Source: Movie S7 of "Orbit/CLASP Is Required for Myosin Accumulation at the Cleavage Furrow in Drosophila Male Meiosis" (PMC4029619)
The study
The authors film living primary spermatocytes from adult Drosophila testes, spread under mineral oil, during meiosis I. They follow microtubules, contractile ring proteins and Orbit (the fly ortholog of the microtubule plus-end protein CLASP), and compare normal cells with mutant, RNAi-depleted or drug-treated cells.

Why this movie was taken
It shows spermatocytes from the hypomorphic mutant orbit7, with no drug. Green is RFP-tubulin (microtubules), shown in false colour; red is GFP-Sqh, the myosin II light chain. It is a single merged widefield fluorescence view with black side borders. Several cells are in view; the paper does not say which one is the cell in its figure. The methods give one image per 30 s; the file has about 51 distinct images, many repeated, and it is not stated that every time point is included. No clock or scale bar is visible in the frames supplied.

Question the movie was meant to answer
In orbit7 mutant spermatocytes, where is myosin II during meiosis I, and how do its distribution, the microtubules and the cell shape change over time?

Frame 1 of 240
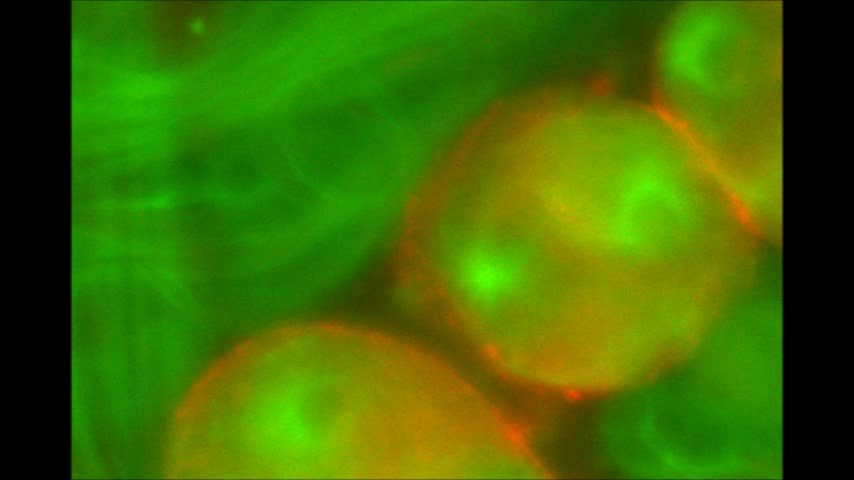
These round cells are primary spermatocytes, which in meiosis I normally build a large bipolar spindle from two centrosomal asters, separate homologous chromosomes, and then cleave in two. During anaphase, microtubules reaching the equatorial cortex and the central spindle help place RhoA-driven actomyosin there. Myosin II, reported by its light chain Sqh, then narrows into a ring that pulls the membrane inward. Orbit/CLASP stabilises microtubules at their plus ends, so the hypomorphic orbit7 allele tests whether myosin can still gather into an equatorial ring when microtubule organisation is compromised.

The most complete spermatocyte is still round and unfurrowed. Its RFP-tubulin is concentrated at two well-separated sites, a compact focus and a curved array around a darker area, probably the two asters. No dense spindle or midzone bundle is resolved between them, although widefield blur could hide one. This could fit prophase or prometaphase, but a later stage with a poor central spindle is also possible, so the stage stays open. Sqh lies in a thin, patchy layer around the cortex with no equatorial band; its strongest stretch is at contact with a neighbour, where two cortices may add together. The neighbouring spermatocytes look similarly rounded, and the long microtubule bundles alongside probably belong to elongating spermatids or somatic cells.

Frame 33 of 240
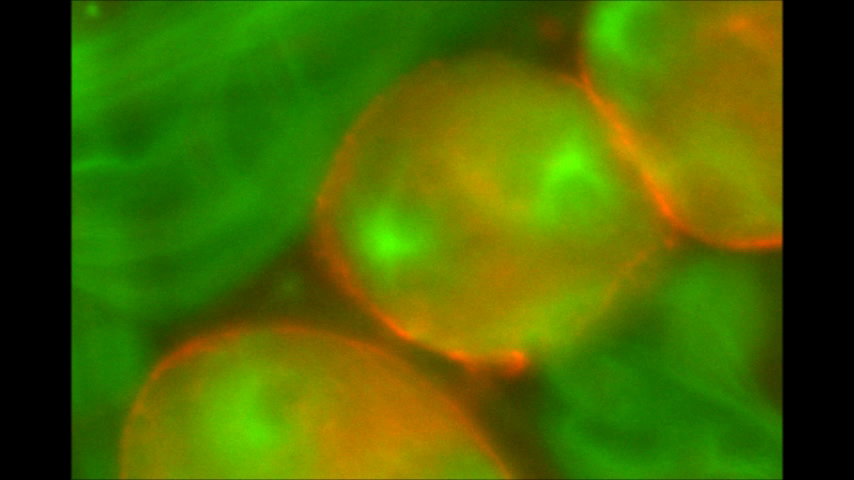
The spermatocyte holds its two asters apart while cortical myosin becomes more continuous, but it has not begun to cleave. The asters stay at nearly the same spacing, with no dense microtubule bundle resolved between them. The curved one has sharpened into a bright apex with microtubules splayed around a dark, rounded area. That area excludes tubulin and could be a nucleus or chromosomes with surrounding membranes, so the stage remains unsettled.

Sqh now traces a firmer line along the side facing the lower neighbour, ending in a bright, slightly protruding patch. The patch lies roughly where a plane midway between the asters would meet the cortex, yet the opposite side has no matching patch, and Sqh also extends toward one aster. This is a lopsided accumulation, not a ring. Local myosin recruitment is probable, though neighbouring cortices sharpen too, so focus contributes. A weak equatorial signal from poorly stabilised microtubules could explain the asymmetry, but contact with neighbours could as well.

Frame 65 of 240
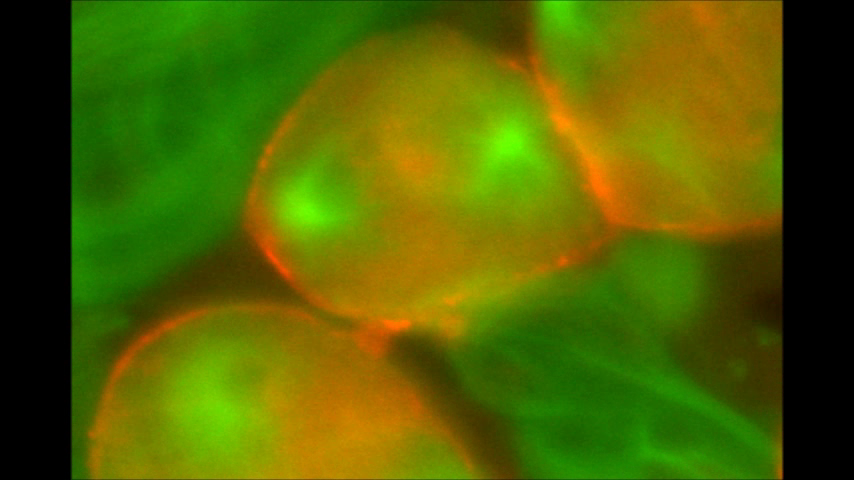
The spermatocyte moves its asters apart without gathering its myosin into a ring. Their spacing grows by about 12% as the rounded outline becomes angular, drawn out toward both aster ends and straighter along its lower flank. The cell itself lengthens only by about 4% and narrows between the asters, so pole separation outpaces cell elongation. This fits anaphase-like movement, though cortical tension, pulling by neighbours or a tilting axis could also contribute. Both asters now fan microtubules inward, but still no dense bundle joins them. The curved aster has lost its clear dark pocket, which weakens the earlier suggestion of a nucleus there.

Sqh fails to consolidate midway between the asters. The protruding patch breaks into pieces, the brightest now abutting Sqh on the lower neighbour, while bright cortex persists beside the other, more compact aster and beaded spots line the straightened flank. I would therefore revise the patch from probable equatorial recruitment to possibly a contact or an intercellular bridge. Scattered myosin would fit poor equatorial signalling from orbit7 microtubules, but an early stage remains possible.

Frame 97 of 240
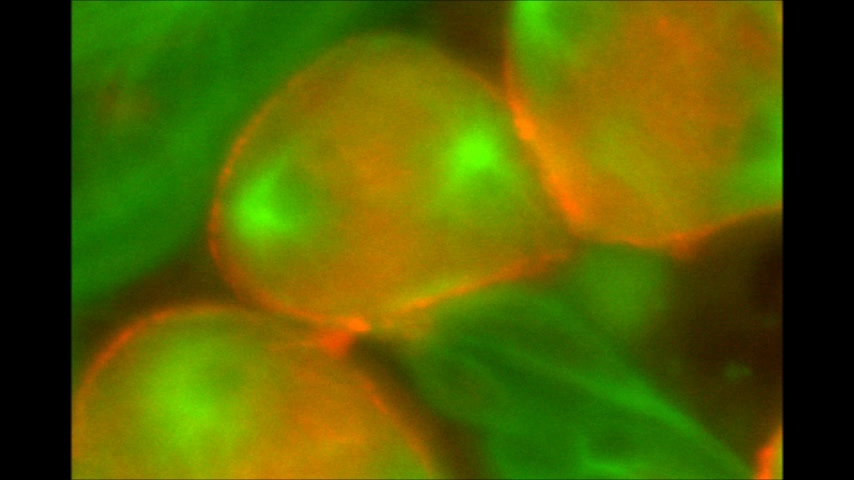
The spermatocyte strengthens its cortical myosin along one flank without starting to cleave. Sqh fades from a short bright stretch beside the aster farther from the upper neighbour, where the cortex rounds out again, but beads still line the rest of that pole, so it has not cleared. The spots on the lower flank join into a continuous line starting near the midplane and running toward the other aster end. The opposite cortex gains no matching band, so this is still a one-sided arc. A thin tubulin strip lies just inside the same stretch; it could be peripheral microtubules reaching the equatorial cortex, but a spermatid bundle below the cell could look the same.

The asters separate only slightly more and still leave a gap with no visible midzone bundle. The aster far from the upper neighbour, compact at first, now bends into a V around a tubulin-poor pocket, on the opposite side of the cell from the first pocket. Sqh at the lower neighbour stays as two abutting spots, one on each cell, despite the cells drifting together; this strengthens the contact or intercellular-bridge reading over a forming ring.

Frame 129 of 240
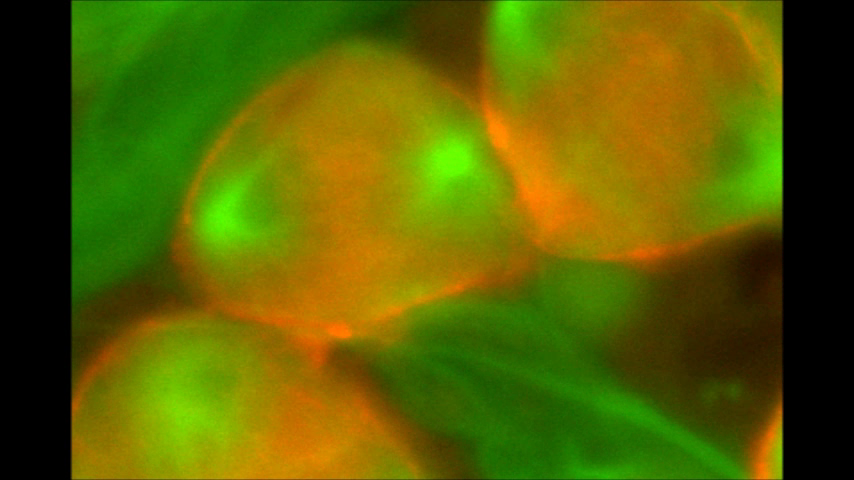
The spermatocyte still does not cleave: its two asters edge farther apart, but the cortex draws no furrow inward. Spacing grows by about 6%, which adds to earlier steps to make it nearly 30% wider than at the start, so slow anaphase-like separation is likely. The inward-fanning microtubules still do not meet in a visible midzone bundle. The cell becomes more angular, with a corner near the curved aster on the side away from the upper neighbour, which could reflect cortical tension or crowding.

Sqh remains on the lower cortex, where the spot near the midplane still points outward, and no opposing band appears. Beads of Sqh also persist at the pole beside the curved aster, so myosin has not cleared from there. The lower neighbour's matching patch dims while this cell's spot stays bright; a focus shift may explain this, but the bridge reading is less secure.

The upper neighbour, also with two asters, carries a broadening Sqh patch roughly midway between them, along its contact with this cell and without a furrow. A compact Sqh spot marks the same contact. Faint microtubule bundles inside the neighbour run close to the patch and fade over the interval. They may help hold myosin there, although contact and an oblique view could widen the patch.

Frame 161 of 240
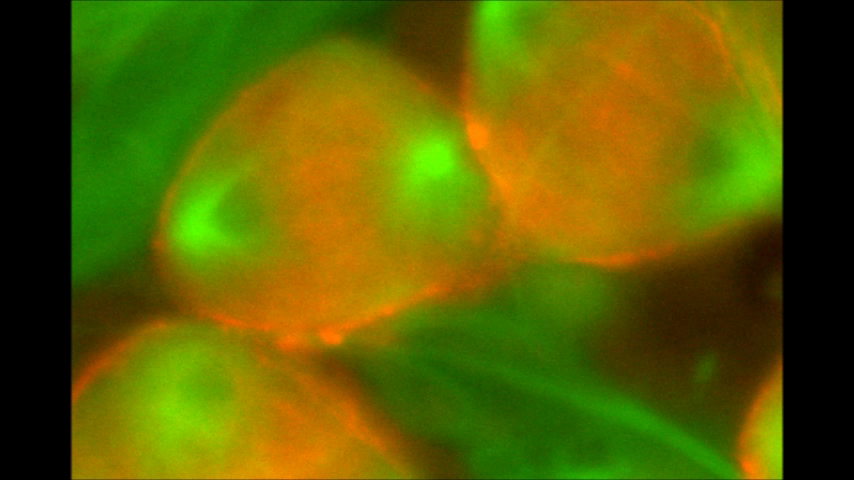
The spermatocyte still fails to turn its cortical myosin into a furrow, although its microtubules now look more like a late-division array. Its asters move about 5% farther apart, and the one away from the upper neighbour still cups a dark, rounded, tubulin-poor area. Similar dark areas lie beside an aster in both neighbours, as they did early in the recording. Because the pocket sits near one pole rather than between the asters, it could be a reforming daughter nucleus. That would favour anaphase or telophase without a visible central spindle over prophase. Chromosomes are unlabelled, however, only one pocket is clear, and pockets present from the start would mean either a late stage throughout or another membrane-bound area.

Sqh thins slightly beside the curved aster but remains along the lower flank, where a second spot appears next to the persistent one as the neighbour's pointed tip disappears. The returning pair again suggests a contact or intercellular bridge.

The upper neighbour's broad Sqh patch fades and leaves thin streaks inside the cell, with few microtubule bundles near it. The compact spot already present at the contact stays bright, so it is a separate structure from the fading patch. The neighbour's myosin therefore gathered without stably forming a ring, probably reflecting weak equatorial maintenance, although focus may contribute.

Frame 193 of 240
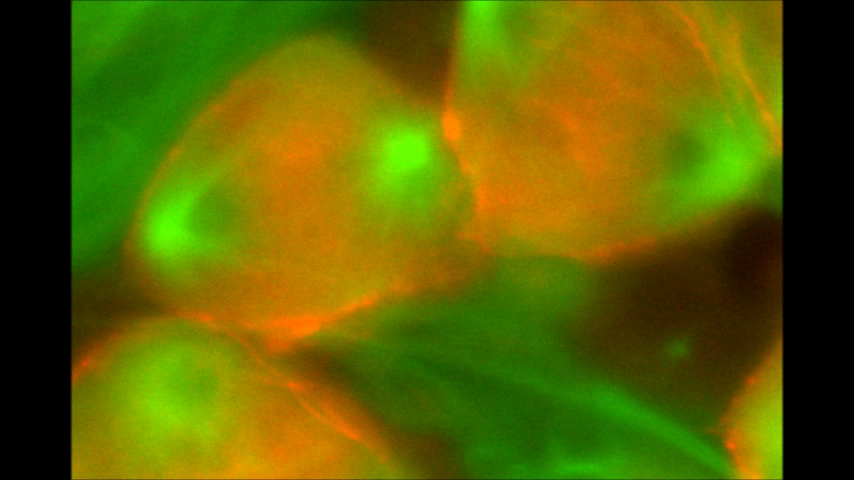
The spermatocyte draws its lower cortical myosin together while losing it from one pole, but it does so on one side only and without cleaving. The paired Sqh spots merge early in the interval into a broad wedge, which then persists along the flank, close to the midplane but slightly toward the curved aster. Over the same time Sqh thins around that aster's end and along the adjoining upper flank, so the pole is clearing late. The fusion weakens the reading of two stable, abutting spots as an intercellular bridge; coalescing cortical actomyosin, perhaps at a contact, now seems as likely. The wedge still points outward, and the opposite cortex gains no matching band, so the myosin forms neither a visible ring nor a furrow.

The asters stop separating as the cell drifts, with no visible midzone bundle. The curved aster retains its dark pocket, and in the upper neighbour similar areas lie inside both asters, one clearer than the other. Paired pockets strengthen the late-division reading, probably as reforming nuclei. If so, poor midzone organisation in orbit7 may leave myosin locally active but not arranged around the whole equator.

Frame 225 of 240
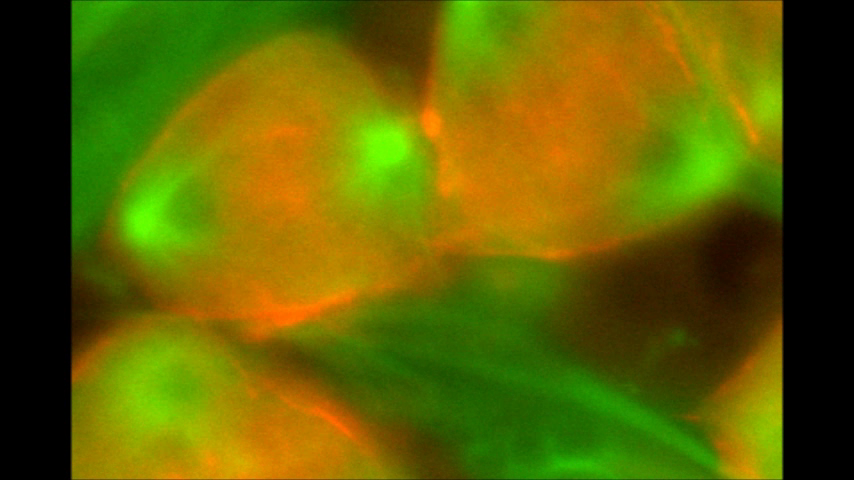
The spermatocyte keeps its myosin active on one flank but still does not turn it into cleavage. The Sqh wedge persists as the cell drifts. By the end of the interval it is less compact, drawn out along the cortex with a short spur into the cytoplasm. The cortex beneath does not indent, the opposite side gains no matching band, and Sqh at the curved aster's pole stays thin, so I read this as local rearrangement rather than ring closure. Diffuse Sqh between the asters could be cytoplasmic, or cortical myosin above or below focus, so a weak partial band there cannot be excluded.

The asters hold their spacing with no visible midzone bundle, and the dark pocket persists, consistent with late division without a central spindle. The stretch without further separation is too short to tell a delayed furrow from a failed one.

In the upper neighbour, Sqh sharpens along the lower cortex, extending toward its probable equator, but no furrow follows. Its compact spot stays at the contact between cells, nearer one aster, which suggests a contact or bridge rather than a forming ring.

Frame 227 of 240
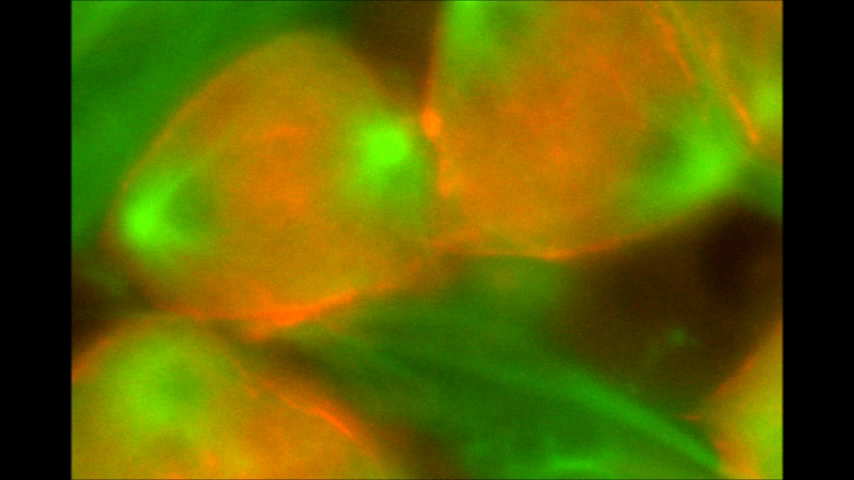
The spermatocytes show no visible change here: the Sqh wedge on the lower flank, the two separated asters with their tubulin-poor gap, and the upper neighbour's myosin-lined lower cortex all look the same. Because the file repeats many images, these are probably copies of one time point, so the match says nothing about whether the myosin or microtubules are stable, and it does not add to the evidence for a stall.

The last state therefore stands: myosin II is concentrated along one side of the cortex, with no furrow and no visible central spindle. That fits weak equatorial signalling from orbit7 microtubules, but the division stage is still inferred from the asters and dark pockets alone.

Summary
In meiosis I, microtubules at the equator normally help RhoA assemble actomyosin into a constricting ring. In other work, hypomorphic orbit mutations spare the first steps driven by peripheral microtubules but impair the interior central spindle, so furrows are unstable (PMC8870657). The file holds only 15 different images. If they are consecutive at 30 s, it spans about 7 minutes, but skipped time points would make it longer.

At frame 1, the most complete spermatocyte is round, with two asters and thin, patchy cortical Sqh. By frame 65 it is angular, its asters are about 16% farther apart, and Sqh is fragmented. At frames 97–129 Sqh lines one flank; by frame 193 it forms a wedge there as the pole beside one aster loses Sqh, and by frame 225 the wedge stretches along the cortex. Aster spacing ends about 37% wider, with nearly all the rise before frame 161. No furrow or dense midzone bundle appears. A tubulin-poor pocket lies beside one aster at frame 1 and beside the other from about frame 97, so it is not one continuous structure.

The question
Partly answered. Myosin II starts patchy (frame 1) and becomes a one-sided accumulation near the midplane (frames 97–227), about 25% above nearby cytoplasm at the end; the opposite cortex never exceeds its cytoplasm. The cell narrows and becomes angular without indenting. Microtubules stay in two separating asters with no visible central spindle. The upper neighbour likewise gains and loses a broad Sqh patch without a furrow (frames 97–161).

In the study's companion films, control spermatocytes (Movie S6) concentrate Sqh on both flanks and furrow, and the same pattern appears in Movie S3, where the spindle is also resolved. The contrast fits myosin recruitment without ring organisation in orbit7. This movie cannot establish the cause: stage is inferred, contacts add Sqh, one focal plane could miss part of a ring, and the recording may end before a delayed furrow. Diffuse Sqh between the asters is present from frame 1 and is about as marked in Movie S3, so it is not a sign of the mutation.

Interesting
1. The asters move apart by about 37% and closer to the cortex while the cell lengthens by only about 8% (from frame 17). Pole separation may continue without a robust central spindle, perhaps through cortical pulling; tilt could contribute. Moderate confidence; test by tracking centrosomes and chromosomes in 3D, with dynein depleted.

2. A compact Sqh spot persists where the upper neighbour meets this cell (from about frame 65 to the end), and Movie S3 shows a similar spot between two cells. It could be a ring canal left by earlier incomplete divisions, or simply contact myosin. Low to moderate confidence; test with Pavarotti, a ring-canal component (PMC8870657), and dye transfer between the cells.

3. A thin tubulin strip lies just inside the flank that gathers myosin (clearest at frames 65–129), and faint bundles run near the neighbour's patch before both fade. Peripheral microtubules may be enough to recruit myosin locally but not to hold it. Low confidence, because spermatid bundles underlie these cells; test with confocal stacks and Pavarotti at peripheral microtubule tips.

